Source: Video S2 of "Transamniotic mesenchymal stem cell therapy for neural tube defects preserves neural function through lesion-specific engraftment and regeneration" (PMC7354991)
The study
The authors work with rat embryos and fetuses whose neural tube fails to close after exposure to all-trans retinoic acid (atRA). They put rat bone marrow-derived mesenchymal stem cells (BMSCs) into the amniotic cavity, or culture them next to embryos, and follow what the cells do.

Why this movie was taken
It belongs to the time-lapse tracking of living BMSCs co-cultured with embryos. BMSCs from 4-week-old Wistar rats carry eGFP from an adenoviral vector (green, marks the BMSCs). They attached overnight in a glass-bottom dish, then were cultured with E10.5 embryos that had atRA-induced neural tube defects and had their yolk sacs removed, at 37 °C and 5% CO2. The grey background is probably transmitted light; the paper does not say. Single panel. The methods give one image every 7 min for 24 h; the exact span of this file is not stated. No clock is readable, and the small scale bar at lower left is not legible. The position of the embryo is not labelled in the frames.

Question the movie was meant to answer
Do the position, shape and contacts of the green cells change during co-culture, and if so how?

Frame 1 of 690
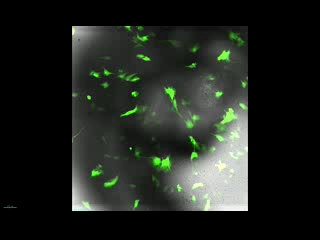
Rat BMSCs are adherent, migratory stromal cells. They pull themselves along by actin-driven protrusion, integrin grip on the substrate and myosin contraction, and they can respond to soluble or contact signals from neighbouring tissue. Here they share a dish with E10.5 embryos whose neural folds failed to close after atRA, with the yolk sac removed so that secreted factors and embryonic surfaces are accessible. The experiment asks whether that company changes where the BMSCs go, what shape they take and whom they touch.

At the start the BMSCs are attached and scattered, mostly as single cells or small groups, with no obvious common orientation. Many are spindle-shaped or spiky and polygonal, as expected after a night of adhesion; a few are small and round, either poorly attached, dividing or dying. Some already touch: one cell sends a long, tapering process toward a softer-edged pair, and a fine strand joins two others near the edge of the dark area. The broad dark mass is probably the embryo blocking transmitted light, though its identity and axis are unmarked. Blurred cells probably lie at other heights. eGFP brightness varies, probably in part because adenoviral dose differs between cells, so it should not be read as cell health.

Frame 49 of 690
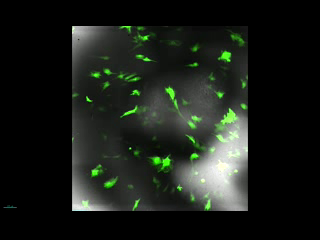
The BMSCs are remodelling their edges much more than they are travelling: most hold their places while extending and retracting processes, as if sampling their surroundings without a shared direction. If the file spans 24 h, this interval is under two hours, so little net migration is not surprising.

The small round cell at the left has spread into a bent spindle, so it was alive and gaining adhesion; the tiny bright dot near the centre has not changed and is more likely a dead cell or fragment. In the bright area, an elongated cell kept its shape for most of the interval, then abruptly became a compact sphere. Mitotic rounding would fit that speed, but detachment or death would too, and daughters would decide it.

Contacts differ in stability. The long process still reaches its neighbour, whereas the fine strand near the dark edge is no longer visible, and its upper cell has become slimmer and more tapered. The shifting shadow probably reflects embryo movement or settling.

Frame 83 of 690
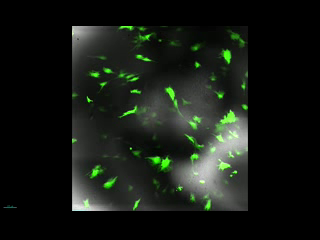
The BMSCs continue to reshape in place, and one resident cell rounds up and then spreads again. A faint, flat body lies at the free end of a spindle-shaped BMSC, at the edge of the bright area, from the start of the movie. Early in this interval it gathers into a small, brighter sphere just beyond that end, moves back until it touches the spindle, then begins to flatten against it, all within about an hour. A thin cell brightens when it draws its cytoplasm into a ball, so this is probably temporary contraction and re-adhesion rather than a newcomer arriving. No daughters appear, and touching does not show that membranes join.

Elsewhere, one cell near the top withdraws its long process and becomes compact, while a cell in the left-hand group extends one, consistent with local protrusion and contraction rather than shared migration. The long process between neighbours still holds, so that contact outlasts the surrounding edge activity.

The sphere in the bright area has become oval without two clear daughters, so division remains unproven. A small spiky cell below it now looks broken into dots, possibly early death. The clearer outlines of cells at the far right mostly reflect the moving shadow.

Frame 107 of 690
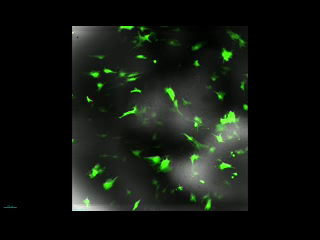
The BMSC network is turning over: one long-standing contact fails while another forms nearby. The long process reaches its partner for about the first half of the interval. The lower partner cell then draws in and becomes a ragged, compact body, and the process ends short of it. Because the partner shrinks as the link goes, probable causes are contraction with loss of adhesion, or early death. The earlier durability of that contact was therefore temporary.

Just below, the BMSC that had rounded up beside the spindle now spreads again. It dims as it flattens and progressively reaches toward a small neighbour, consistent with actin-driven protrusion after re-adhesion. Overlap at different heights could mimic contact.

Near the top, one of two adjoining elongated cells abruptly becomes a small sphere, leaving its partner spread. Two cells at the right break into small bodies, suggesting blebbing or death, though focus could contribute. The oval cell still shows no daughters, while the broken-looking spiky cell is more continuous, weakening my death reading. Most others stay in place, without shared migration.

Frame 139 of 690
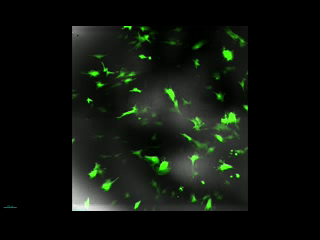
The BMSCs keep cycling between contraction and re-spreading, and a cell I thought might be dying has recovered. The ragged partner of the broken contact regrows pointed processes in several directions, one toward the tapering end of its former neighbour. That weakens early death and favours contraction with temporary loss of adhesion, though a gap remains and the contact is not clearly restored.

In the left-hand group, a spindle-shaped cell rounds up for roughly half the interval, then quickly puts out arms in two directions. This could be re-adhesion, or division with daughters still overlapping. The small sphere near the top moves back beside its spread partner, perhaps pulled by an unseen tether.

Just below the recovering cell, the recently extended branch shortens and broadens into a sheet, so its contact is less certain. The small bodies at the right stay round and separate, strengthening the death reading there. The oval cell shrinks without daughters, making division less likely. Most cells hold their places.

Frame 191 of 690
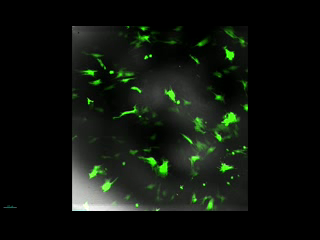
Two BMSCs now probably divide, so the population is proliferating as well as reshaping. Next to the large pair by the dark mass, a triangular cell retracts its processes and becomes a compact sphere; it then elongates, and within about an hour two separate, dimmer, spreading bodies replace it. That order fits mitotic rounding, cytokinesis and sharing of eGFP between daughters, although DNA is unmarked. In the left-hand group, the two arms that grew from the rounded cell come apart early as two separate spindles, which completes the same sequence. The lower of these spindles touches a neighbour for much of the interval, then rounds up again late, so one daughter's new hold is temporary.

Rounding also breaks contacts. In the bright central area, the tapering end that faced the recovering cell collapses late into a sphere, probably a separate small cell rather than the single process I described earlier. The spread partner near the top also rounds up. A spindle at the lower edge stays round through much of the interval without daughters, so detachment or death remains possible. Small bodies at the right scatter, consistent with death debris. Most other cells hold their places.

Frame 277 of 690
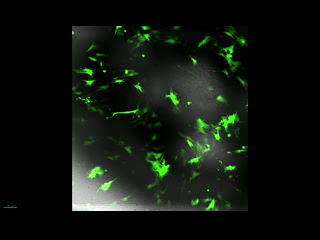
The BMSCs are building broader, more branched contacts, and rounding often comes first. Beside the dark mass, the elongated member of the large pair quickly collapses to a sphere trailing a thin strand. It then re-spreads against its neighbour, and the two gradually become a web of arms enclosing gaps. A compact cell at the upper right does much the same, rounding early and later extending into a perforated, branched form. Mitosis would explain both, but no separate daughters are resolved, so contraction and re-adhesion remains possible. Contact is visible; membrane fusion is not shown.

At the right, the large sheet-like cell retracts into branches, one meeting the cell below. A nearby cell in the bright area rounds and re-spreads into a fan of spindles, so local clusters are consolidating without a shared direction of travel.

The sphere beside the central cell soon blends back into it, weakening my claim that it was a separate cell. On the left, a ragged cell breaks into a string of dots, probably dying.

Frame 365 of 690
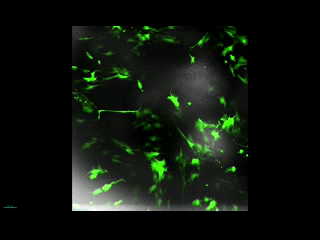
The BMSCs are now stretching some contacts while compacting others. Beside the dark mass, a long, thin cell holds its right-hand end against a blurred cluster while its other end advances steadily toward the left-hand group. Its shaft lengthens, thins and straightens, and the free end turns sharply late on. A straight shaft between two ends suggests a cell under tension, pulling between adhesions; in fibroblast-like cells, actin protrusion at the moving end would drive this.

The web beside the dark mass closes its gaps and draws into a dense, spiky body, so that branched state was temporary, probably reversed by myosin contraction. At the upper right, the perforated form condenses and then separates into several bodies. It was therefore probably a cluster of cells, not the single cell I described.

Two left-hand cells join through a new arm, and the bright-area sheet extends toward its branched neighbour. The left-hand string of dots never re-forms a cell, strengthening the death reading.

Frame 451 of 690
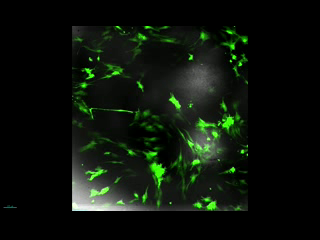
The long, thin BMSC becomes a bridge between two groups. Its leading end keeps advancing until it meets a blurred cell of the left-hand group, while its other end stays beside the cluster by the dark mass. The span lengthens by about a fifth, so the cell is stretching more than travelling. At the trailing junction the eGFP signal falls to less than half around mid-interval, then partly recovers without that end moving away. The rear attachment therefore probably thins rather than releases. One such cell does not show attraction to the embryo.

At the lower left, a cell's long arm separates early as a short spindle while the rest compacts into two bodies. It was either a neighbouring cell or a daughter. Its upper neighbour opens into branches. Below the dark mass, a cell hanging from the dense body's lower end suddenly lets go and compacts, then re-spreads as an upright spindle. Late in the interval, a faint spread cell beside it rounds up, and within about half an hour two diverging bodies replace it, probably a division of that neighbour.

The dense body grows a tapered tail, and faint spindles form a more continuous arc toward it, though focus may contribute. A small compact cell near the central cell breaks into dots, probably dying.

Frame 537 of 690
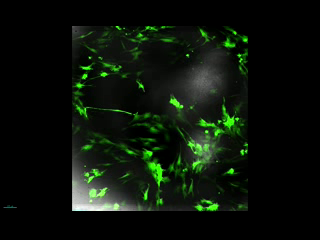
The BMSCs keep dividing while they rebuild their contacts. Below the dense body's tail, a faint spindle gathers into a bright, compact body, which about half an hour later splits into two parallel bodies with a clear gap between them. Both then start to spread and dim. This is the clearest cytokinesis so far, although DNA is unmarked.

Neighbouring clusters do not share one fate. At the right, an upper spindle joins the spiky body below it, giving a star shape with one long arm. Near the lower edge, three neighbouring cells draw together and link round a gap. The faint spindles curving beside the dark mass form a more continuous band leading to the dense body, probably cells aligning along one another, though focus may still contribute. In the lower-left group, a branched body resolves into several rounded ones, either separating cells or early death.

Below the bright area, a spindle-shaped cell quickly compacts, re-extends as a long strand, then settles as a shorter upright spindle. No daughters are resolved, so this looks more like contraction and re-adhesion.

The long, thin cell lengthens a little more and bows, still spanning from the left-hand group to the cells by the dark mass. A bowed shaft is not simply pulled taut between its ends; contacts along its length or shifting neighbours may bend it.

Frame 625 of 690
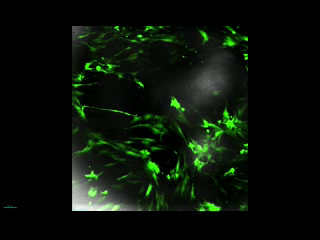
The BMSCs are joining into networks on one side while a dense group gives way on another, and one more cell divides. In the left-hand group, three or four separate cells draw together into a linked loop around a sphere, which is either a rounded cell or one still dividing. At the lower left, the rounded bodies become one spiky, star-shaped body, weakening my early-death reading. The ring near the lower edge fills in. Between the dense body and the spindles to its right, a cell rounds up, elongates and separates into two bodies within about an hour, probably a division; the two stay side by side.

The dense body holds its length for most of the interval, then loses its lower part, with about a quarter of the group's eGFP, from one image to the next, leaving a compact body with a thin tail. The signal does not reappear above, so a cell probably detached or left focus rather than only contracting; adhesions failing under myosin tension would fit. A flat neighbour compacts soon afterwards, as if it had lost an anchor.

The lower part of the bright-area cluster opens into arcs around gaps, while nearby spindles lengthen side by side, probably guiding one another by contact. The long, thin cell keeps both ends in place and stays bowed, so the bridge persists. Contacts are increasing locally, but shared travel toward the presumed embryo is not evident.

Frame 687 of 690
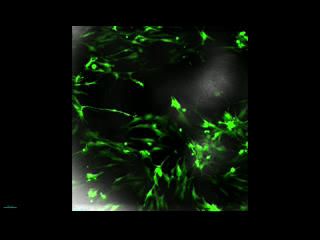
The BMSCs link up below the dark mass while others round up nearby, so the network gains and loses members at once. The dense body's tail and the spindle beneath it meet by mid-interval through a thin strand, which thickens into a chain. The body itself then narrows and puts out arms. Beside it, small rounded cells spread into spiky ones, so they were alive and probably regaining adhesion.

At the edge of the bright-area cluster, a long spindle abruptly becomes a small sphere and stays round without daughters. A faint strand toward the cluster is probably a retraction fibre. Other spheres and a row of dots appear among the spindles to its left; detachment or death seems likelier than division, but is unproven. At the upper right, a spread cell abruptly rounds up, stays a sphere for most of an hour, then becomes lobed and part of a clump of round bodies, as a cell above it also becomes a rounded pair. Division is possible there, but no daughters have spread by the end.

The sphere in the left-hand loop stays undivided, weakening the mitotic reading. The bridge holds. Overall, shapes and contacts change greatly, with no shared travel toward the presumed embryo.

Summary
BMSCs move and reshape by balancing actin protrusion, integrin adhesion and myosin contraction; in this movie that balance mainly rebuilds contacts, while some cells divide. Each image is held for about three frames, so hours assume roughly 230 images taken 7 min apart (about 27 h in all). At frame 1 the cells are scattered, mostly single or in small groups. Up to frame 107 (about 4 h) they mostly extend and retract processes in place, and one long contact breaks. By frame 191 (about 7 h) two cells have rounded and been replaced by pairs of bodies, and three more such events follow near frames 445, 520 and 575; these are probable divisions, which fits cultured BMSCs averaging about a day per cell lifetime (PMC6447157). Other cells round and re-spread without daughters, and some fragment, probably dying. By frame 277 (about 11 h) branched clusters form beside the presumed embryo and at the right. From frames 277 to 451 one cell stretches into a long bridge, one end advancing to the left-hand group while the other stays put. By frame 451 (about 17 h) elongated, dimmer cells are more numerous, in arcs around the dark mass. The area labelled by eGFP roughly doubles by about frame 600, then dips slightly. At frame 687 (about 27 h) linked chains, loops and clusters coexist with rounded cells and debris.

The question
Yes, all three change, but the movie answers only partly. Shape changes are clear: compact, spindle, branched and star forms interconvert, and long spindles become common (frames 1, 277, 451, 687). Contacts also change clearly. Individual links break (frame 107), and part of the dense group is lost abruptly (near frame 602), yet groups and chains are more extensive by frames 451 to 687; touching does not prove junctions or fusion. Position is less certain. The bridge cell's advancing end travels (frames 277 to 451), and labelled area within the dark mass rises about 2.4-fold from first to last, against 1.6 to 1.9-fold elsewhere, but a field-wide estimate of motion shows no net drift toward it. Division, settling, focus or rising eGFP could add visible cells. The embryo has no visible outline here, and the companion movie also contains an embryo, so without an embryo-free control these changes cannot be attributed to the embryo.

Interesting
First, the bridge cell lengthens about 1.7-fold between frames 277 and 687, with its right end fixed beside the dark mass, and its shaft ends thin and beaded. It is nearly straight at first but bowed later, so tension between two groups is not the whole story; it could also be a cell-to-cell conduit. I am fairly sure of the stretching, unsure of tension or transfer. Laser cutting would test tension; a membrane label and a dye in one end-group would test transfer.

Second, faint spindles align in arcs and a fan around the dark mass (frames 451 to 687). This could reflect contact guidance, matrix alignment or an embryonic cue. I am moderately sure of the alignment, not its cause. Z-stacks, orientation analysis and a bead or control embryo could separate these.

Third, the zone above the central cell loses nearly all its labelled cells by frame 687, while surrounding groups grow. One of them compacts, shrinks to a dot and vanishes, which favours local death or detachment; outward movement or loss of focus could explain others. I am fairly sure of the clearing, not its cause. Nuclear tracking, a death dye and embryo mapping would test it.

